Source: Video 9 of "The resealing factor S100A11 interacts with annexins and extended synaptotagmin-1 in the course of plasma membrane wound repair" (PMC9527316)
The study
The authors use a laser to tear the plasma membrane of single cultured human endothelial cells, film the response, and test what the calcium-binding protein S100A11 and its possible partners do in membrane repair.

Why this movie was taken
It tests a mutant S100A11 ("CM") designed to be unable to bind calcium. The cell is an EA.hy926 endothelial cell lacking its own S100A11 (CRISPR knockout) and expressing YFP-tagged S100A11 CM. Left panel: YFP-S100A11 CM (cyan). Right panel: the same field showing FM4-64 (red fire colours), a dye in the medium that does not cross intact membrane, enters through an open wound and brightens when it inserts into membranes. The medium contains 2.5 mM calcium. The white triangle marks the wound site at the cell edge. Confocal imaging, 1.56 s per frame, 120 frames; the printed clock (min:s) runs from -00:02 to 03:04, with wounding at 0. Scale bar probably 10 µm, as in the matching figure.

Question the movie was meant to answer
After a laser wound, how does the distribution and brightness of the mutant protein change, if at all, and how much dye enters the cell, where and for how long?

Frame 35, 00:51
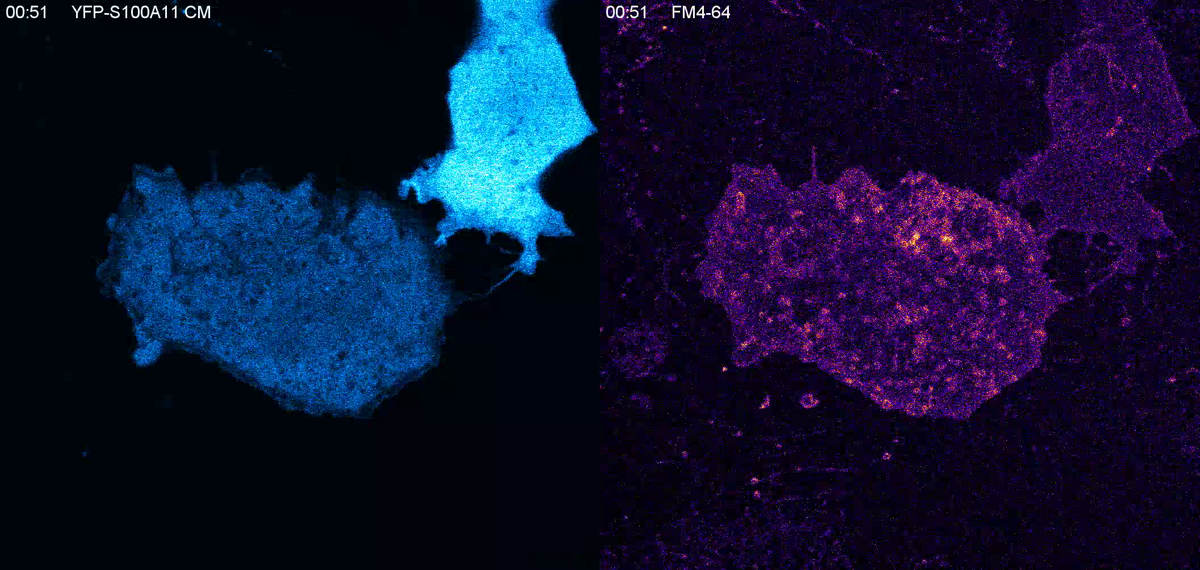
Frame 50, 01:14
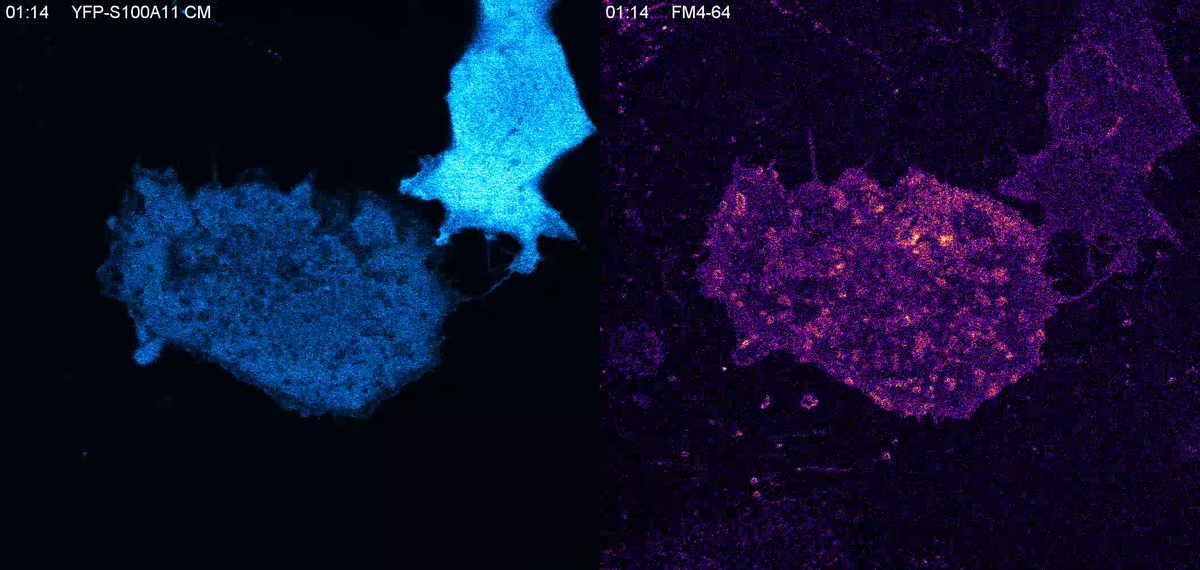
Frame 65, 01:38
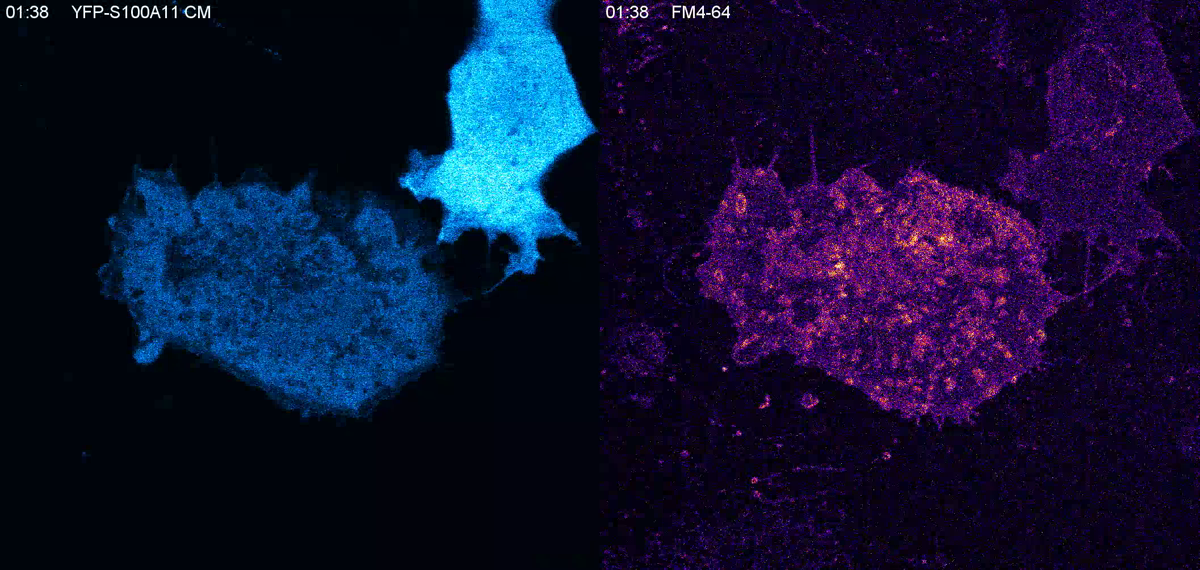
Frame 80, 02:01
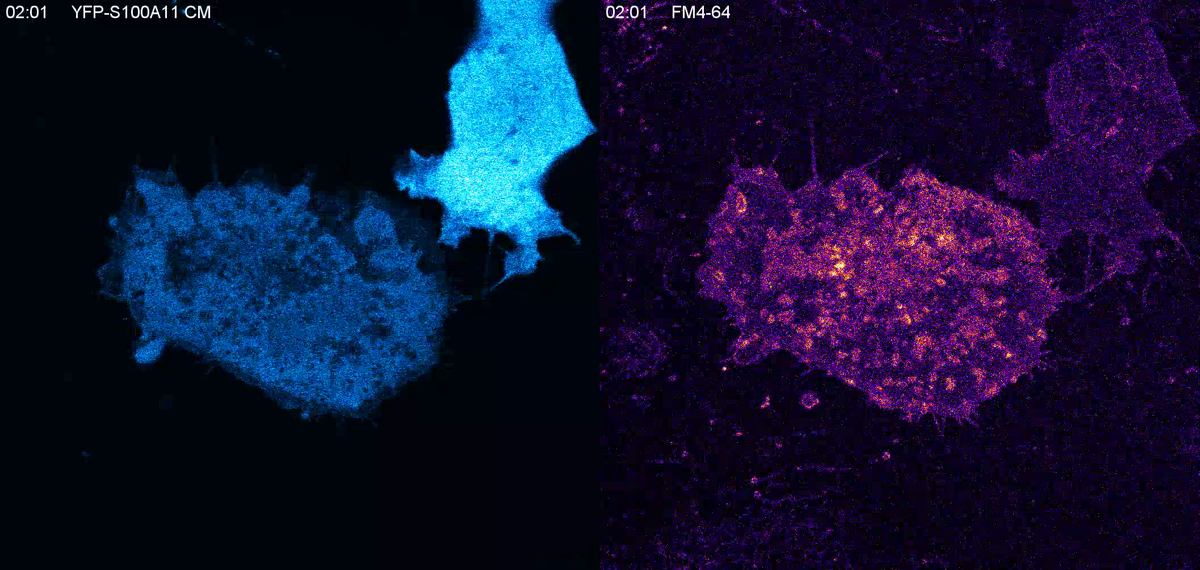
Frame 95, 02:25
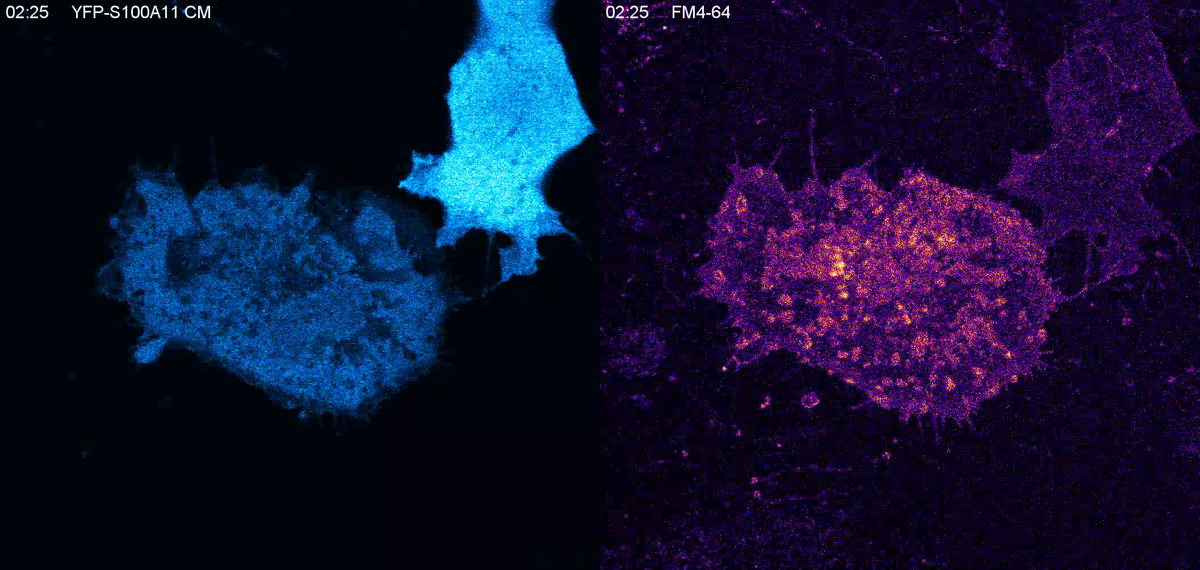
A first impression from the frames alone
About half a minute after wounding, the wound margin empties of cytosolic S100A11 mutant while its membranes stay dye-rich and its outline stays in place. Seen: the injury is first a narrow dark strip. Between about 00:34 and 00:45 a much wider band of margin abruptly loses mutant signal and then slowly widens. FM4-64 stays strong there, and a dye-bright edge still follows the original cell border, so this is neither retraction nor simple loss of the lamella. Known: vesicle patching and shedding of damaged margin can both follow calcium entry. Inference: crowded or swollen membranes may displace cytosol, an internal partition may form behind the damaged edge, or an opened lamella may collapse into two membranes with almost no cytosol between them. The delay suggests a secondary process rather than direct laser damage.

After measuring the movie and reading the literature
Delayed emptying of one unrepaired cell's wound edge
In the single cell that could be tested, about 31 to 45 seconds after a laser wound that did not heal, part of the edge beside the wound abruptly lost its soluble protein while its dye-stained membranes brightened and its outline stayed put.

Limits first. This is one cell, one event and one optical slice. No movie has an inert cytosol marker, and no second knockout cell with the calcium-blind mutant is available. The 3 testable movies with functional S100A11 do not show the delayed step (0 of 3), and are not replicates.

What is seen is firm. After the laser hit, the wound rim dims and refills, reaching 0.98 of its pre-wound level relative to the core at 21 s. It then falls from 0.95 at 29 s to 0.69 at 43 s, and drifts to 0.59. Of 24 rim sectors, only two adjacent wound-side sectors step down by more than 0.15 at 31-35 s; one other does so at 131 s. Pixels selected only for losing protein gain dye, 56 to 77, while neighbours go 39 to 44. Dye begins rising one to three frames before protein falls. The usable part of the outline hardly moves. Neighbour, debris and registration are steady, so this is not a field-wide focus, gain or splice event. A local focus or height change is not excluded.

Similar dye-rich, protein-poor patches appear later throughout this cell, and the channels become increasingly complementary, r from 0.04 to -0.51. Protein-poor area by itself also rises late in some other movies, so that measure is not specific.

The first reader's delayed secondary process is supported. The mechanism is not settled. Accumulated membrane displacing cytosol is slightly favoured because dye leads and because patches occur in thick cytoplasm. Collapse of a leaking lamella is nearly as likely: protein did not rise in the ring next to the band, and Figure S8B shows another unrepaired cell whose dye-rich margin has lost its ER marker, which argues against swollen ER there. A sealed partition is less likely: Video 5, where repair works, forms a protein-free remnant behind a bright boundary within about 12 s, whereas Video 9 shows no such boundary.

The paper shows this cell only to 9.36 s and plots local protein to about 31 s, just before the event; it invokes leakage. Figure S7 adds only blots and summary bars. The nearest opened biology is convoluted vesicles at endothelial wounds and excision of damaged membrane. What remains new is the abrupt, delayed timing in one cell: a lead, not a rule. An inert cytosol marker, plasma-membrane marker and fast z-stacks in repeated cells would decide.

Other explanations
(a) Thinning or collapse of the leaking lamella into two close membranes, about 32%. For: fixed outline, spikes appear, core YFP falls 373 to 158-175, the dye can brighten when the upper membrane enters the slice; ER withdrawal from a dye-rich margin in Figure S8B fits this too. Against: similar patches in central cytoplasm; dye rises slightly first. Needs z-stacks; cannot be run.
(b) Delayed or incomplete excision or internal partition, about 15%. For: Video 5 margin becomes a YFP-free dye-bright remnant behind a new YFP-bright boundary by 6-12 s. Against: in Video 9 no bright boundary or gap is seen, dye entry continues and patches form elsewhere.
(c) Local lifting out of the slice, about 12%. Field-wide focus change is excluded; local change is not. Against: FM stays bright at the same outline.
(d) Bleaching, display or compression artefact, about 3%. Neighbour flat, early dip recovered, opposite FM step.

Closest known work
Nearest in condition: PMC9527316 (opened; source): same cell, failed repair, dye entry and YFP leakage; Figure S8B shows ER absent from a dye-rich margin. Not described: delayed local step and channel complementarity.
Nearest in biology: PMC10161044 (opened, passages): laser-wounded HUVEC with FM4-64 and CLEM; convoluted vesicular membranes at the wound. No cytosol-emptying step in passages read.
PMC6669444 (opened, passages): pore toxin causes ER vacuoles reaching cortex; different injury and timescale, and Figure S8B makes ER less likely here.
PMC6802926 (opened, passages): review of resealing then excision of damaged membrane, needing ANXA2-S100A11 and actin; here functional S100A11 is lacking.
PMC8090859: abstract only, background.
Left as new: timing and abruptness of a local cytosol loss with dye gain, in one cell.

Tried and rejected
Measurements against my reading: no delayed step in 0 of 3 testable other movies; step below -0.15 at the stated time in only 2 of 24 rim sectors; onset not strictly ordered by distance; no YFP rise in the ring next to the band; ER absent from the dye-rich margin in Figure S8B. The "YFP-poor" area measure also rises late outside the wound area in Videos 7 and 8 (rest of cell 3.1% and 4.2% at 182 s, against 6.0% in Video 9) and in the far rim of Videos 8 and 12 (57.5 and 48.4 um2, against 13.1 in Video 9), so late patches by that measure are not specific to Video 9.
The complementary pattern is stronger in Video 9: detrended r -0.55 against -0.15, -0.20, -0.09 in Videos 5, 8, 12; Video 7 gives +0.46, expected for a membrane-binding annexin.
In the same measure, YFP-poor and dye-enriched area near the wound in Video 9 went 1.2 um2 (31 s), 11.8 (35 s), 23.8 (42 s), 69.9 (182 s); Videos 5, 8, 12 already had 16.8, 22.6, 16.9 at 3 s; this shows the measure detects visible cases.
Rejected: first sector analysis in a check included the bright neighbour, giving a false rise; only its correlation, core and neighbour values are used. Drift, focus, gain and bleaching of the field rejected. Literature searches found no match, but cover titles and abstracts only.

